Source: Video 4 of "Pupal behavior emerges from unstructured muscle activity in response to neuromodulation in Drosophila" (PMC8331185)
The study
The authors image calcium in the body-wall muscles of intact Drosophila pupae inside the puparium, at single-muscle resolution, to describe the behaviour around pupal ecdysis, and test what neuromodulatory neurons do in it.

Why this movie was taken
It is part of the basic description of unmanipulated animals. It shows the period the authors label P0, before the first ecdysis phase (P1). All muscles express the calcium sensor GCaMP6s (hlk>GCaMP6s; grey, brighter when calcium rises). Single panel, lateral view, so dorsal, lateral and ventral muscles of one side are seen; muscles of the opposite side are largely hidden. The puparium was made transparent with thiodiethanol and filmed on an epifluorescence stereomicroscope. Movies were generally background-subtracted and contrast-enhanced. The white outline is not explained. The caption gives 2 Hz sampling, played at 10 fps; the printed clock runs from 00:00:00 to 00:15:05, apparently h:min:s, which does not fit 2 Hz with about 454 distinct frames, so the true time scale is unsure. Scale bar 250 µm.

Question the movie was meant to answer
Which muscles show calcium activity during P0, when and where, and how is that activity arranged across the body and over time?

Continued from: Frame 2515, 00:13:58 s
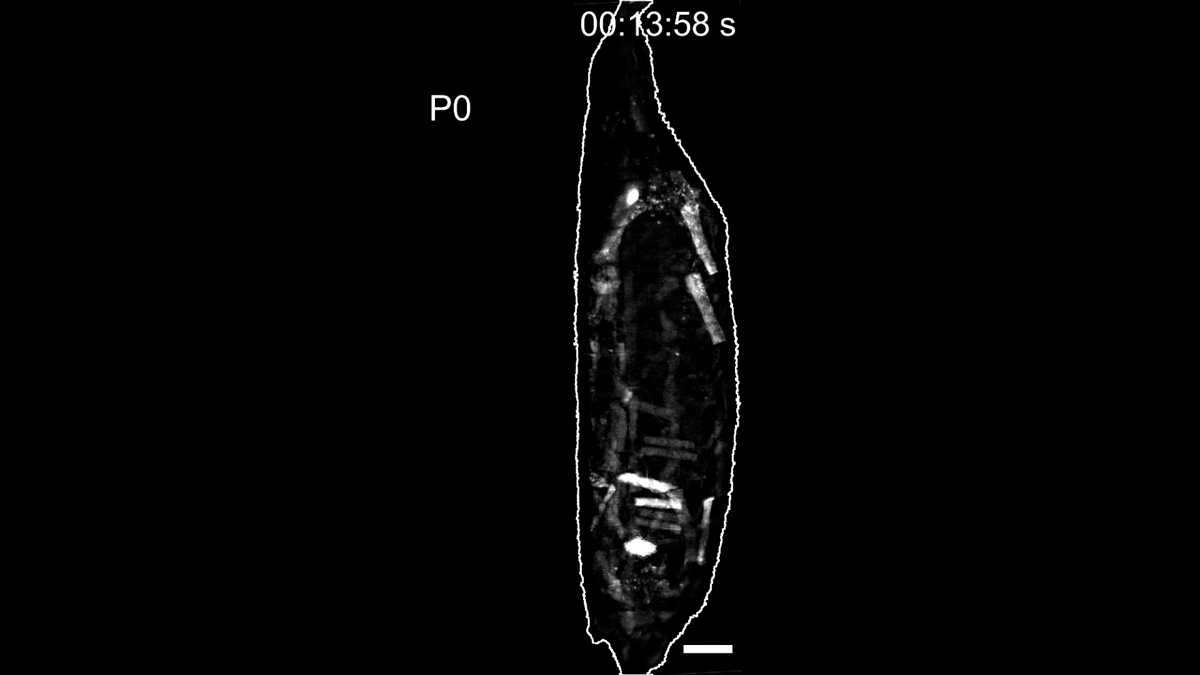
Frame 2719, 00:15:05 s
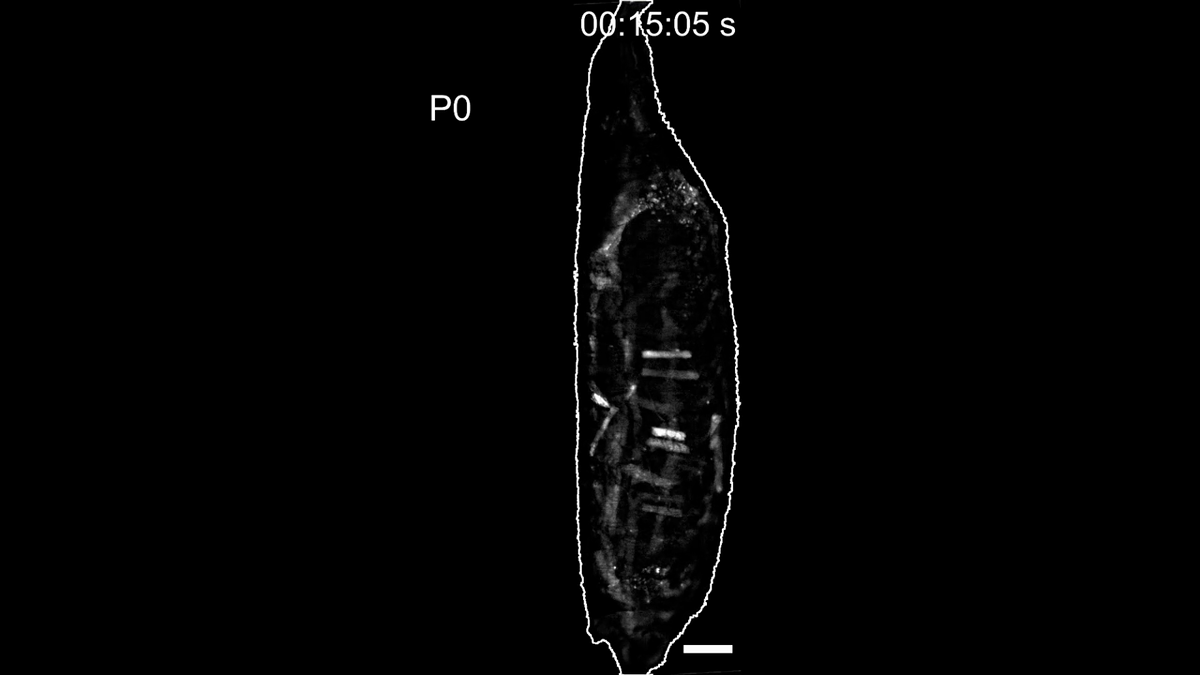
The tail activation travels to the front, and after another anterior burst the movie ends during a further one. Slanted fibres two and three segments ahead of the tail light by 14:00, and the rear sets fade by about 14:02 as the foremost oblique fibre and front transverse fibres light and then saturate (14:02–14:08). The passage takes roughly 10 s, again with little transverse activity in the segments between.

The foremost plate and a dorsal-flank oblique fibre fire next, then a chain fibre with posterior spots. At 14:35–14:40 two anterior to mid-body segments activate transverse and slanted fibres almost together, the rear set fading first; no lateral oblique fibre follows. One dorsal-flank oblique fibre and one front fibre fire at 14:50–14:57.

From 15:02 transverse fibres in two posterior segments rise before their slanted partners, so slanted fibres need not lead. By 15:05 the rearmost set is fading and the next segment forward has joined, so the activity has begun to move forward; whether it reaches the front is not shown. A small crossed pair on the dim-chain flank repeats one segment forward of its 13:58 counterpart, suggesting it belongs to the segmental program.

P0 activity thus alternates irregularly between probably independent motor neuron firing and recurrent, variable bursts.

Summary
In this pupa, motor neurons excite segmentally repeated body-wall muscles; calcium rises, fibres shorten, and GCaMP6s brightens. During P0 the muscles alternated between near silence, firing of one or a few fibres, and irregular bursts shared by neighbouring segments. At least 18 bursts began, 27–87 s apart on the printed clock, at about 0:05, 1:28, 2:08, 2:40, 3:28, 4:45, 5:30, 6:35, 7:27, 8:53, 9:28, 10:40, 11:17, 11:58, 13:25, 13:57, 14:35 and 15:02. Transverse and slanted fibres usually fired first, probably squeezing the girth. Steep lateral oblique fibres followed in about half of the bursts; longitudinal fibres on the presumed dorsal flank, opposite the dim chain, often lasted longest. Onset varied: forward from posterior segments (0:05, 2:40, 4:45, 9:28, 13:57), nearly synchronous (3:28, 5:30, 11:58, 13:25), or backward from an anterior segment (1:28, 8:53). Switch-off in the large bursts nearly always ran from rear to front. Probably a central circuit drives successive motor pools with flexible timing, while separate motor neurons also fire independently. The movie ended during another burst.

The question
The movie answers this largely. All visible fibre classes were active at some time: transverse, slanted, oblique, longitudinal and foremost muscles. For about three quarters of the time no transverse or slanted fibre was strongly active in the five segments measured; two or more segments were active together for about 13%. Tail-to-front progression took under 10 s at 4:45 but about 14 s at 9:28. Some bursts stayed local (10:40 mid-body, 11:17 anterior). The movie does not settle left–right coordination, because the opposite side is hidden, or true intervals and speeds, because the clock is unsure. It shows one animal, and fibre identities and dorsal–ventral orientation are presumed.

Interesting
1. Onset direction varies, yet lateral oblique fibres, when they fire, follow the transverse or slanted phase, and switch-off runs forward. In P1 of this study's lateral movie, the lateral contraction recruits transverse, slanted and dorsal-flank fibres from tail to front, and rolling, anteriorly directed waves are known in Phase I (PMC5720592). P0 bursts might be early, loosely timed versions of that program; I am moderately confident of the likeness, not of shared circuitry. Compare onset order per fibre across P0 and P1 in many animals, then image motor neurons in isolated pupal nervous systems.

2. Fibre groups are recruited incompletely: the 2:40 and 9:28 waves ran through slanted fibres with anterior transverse sets nearly silent, and lateral oblique fibres were absent at 5:30 and 14:35. Motor neurons might differ in threshold. Since the same transverse fibres fired strongly in other bursts, degeneration is unlikely for them. Stimulate motor neurons at graded strength and see which pools join first.

3. Foremost muscles and single chain fibres fire apart from bursts (4:10, 6:22, 11:40, 9:53, 13:20). This could be separate motor drive or muscle-intrinsic excitability; confidence is low to moderate. Silence motor neurons, for example with Kir2.1 or tetanus toxin, and see whether the flashes persist.

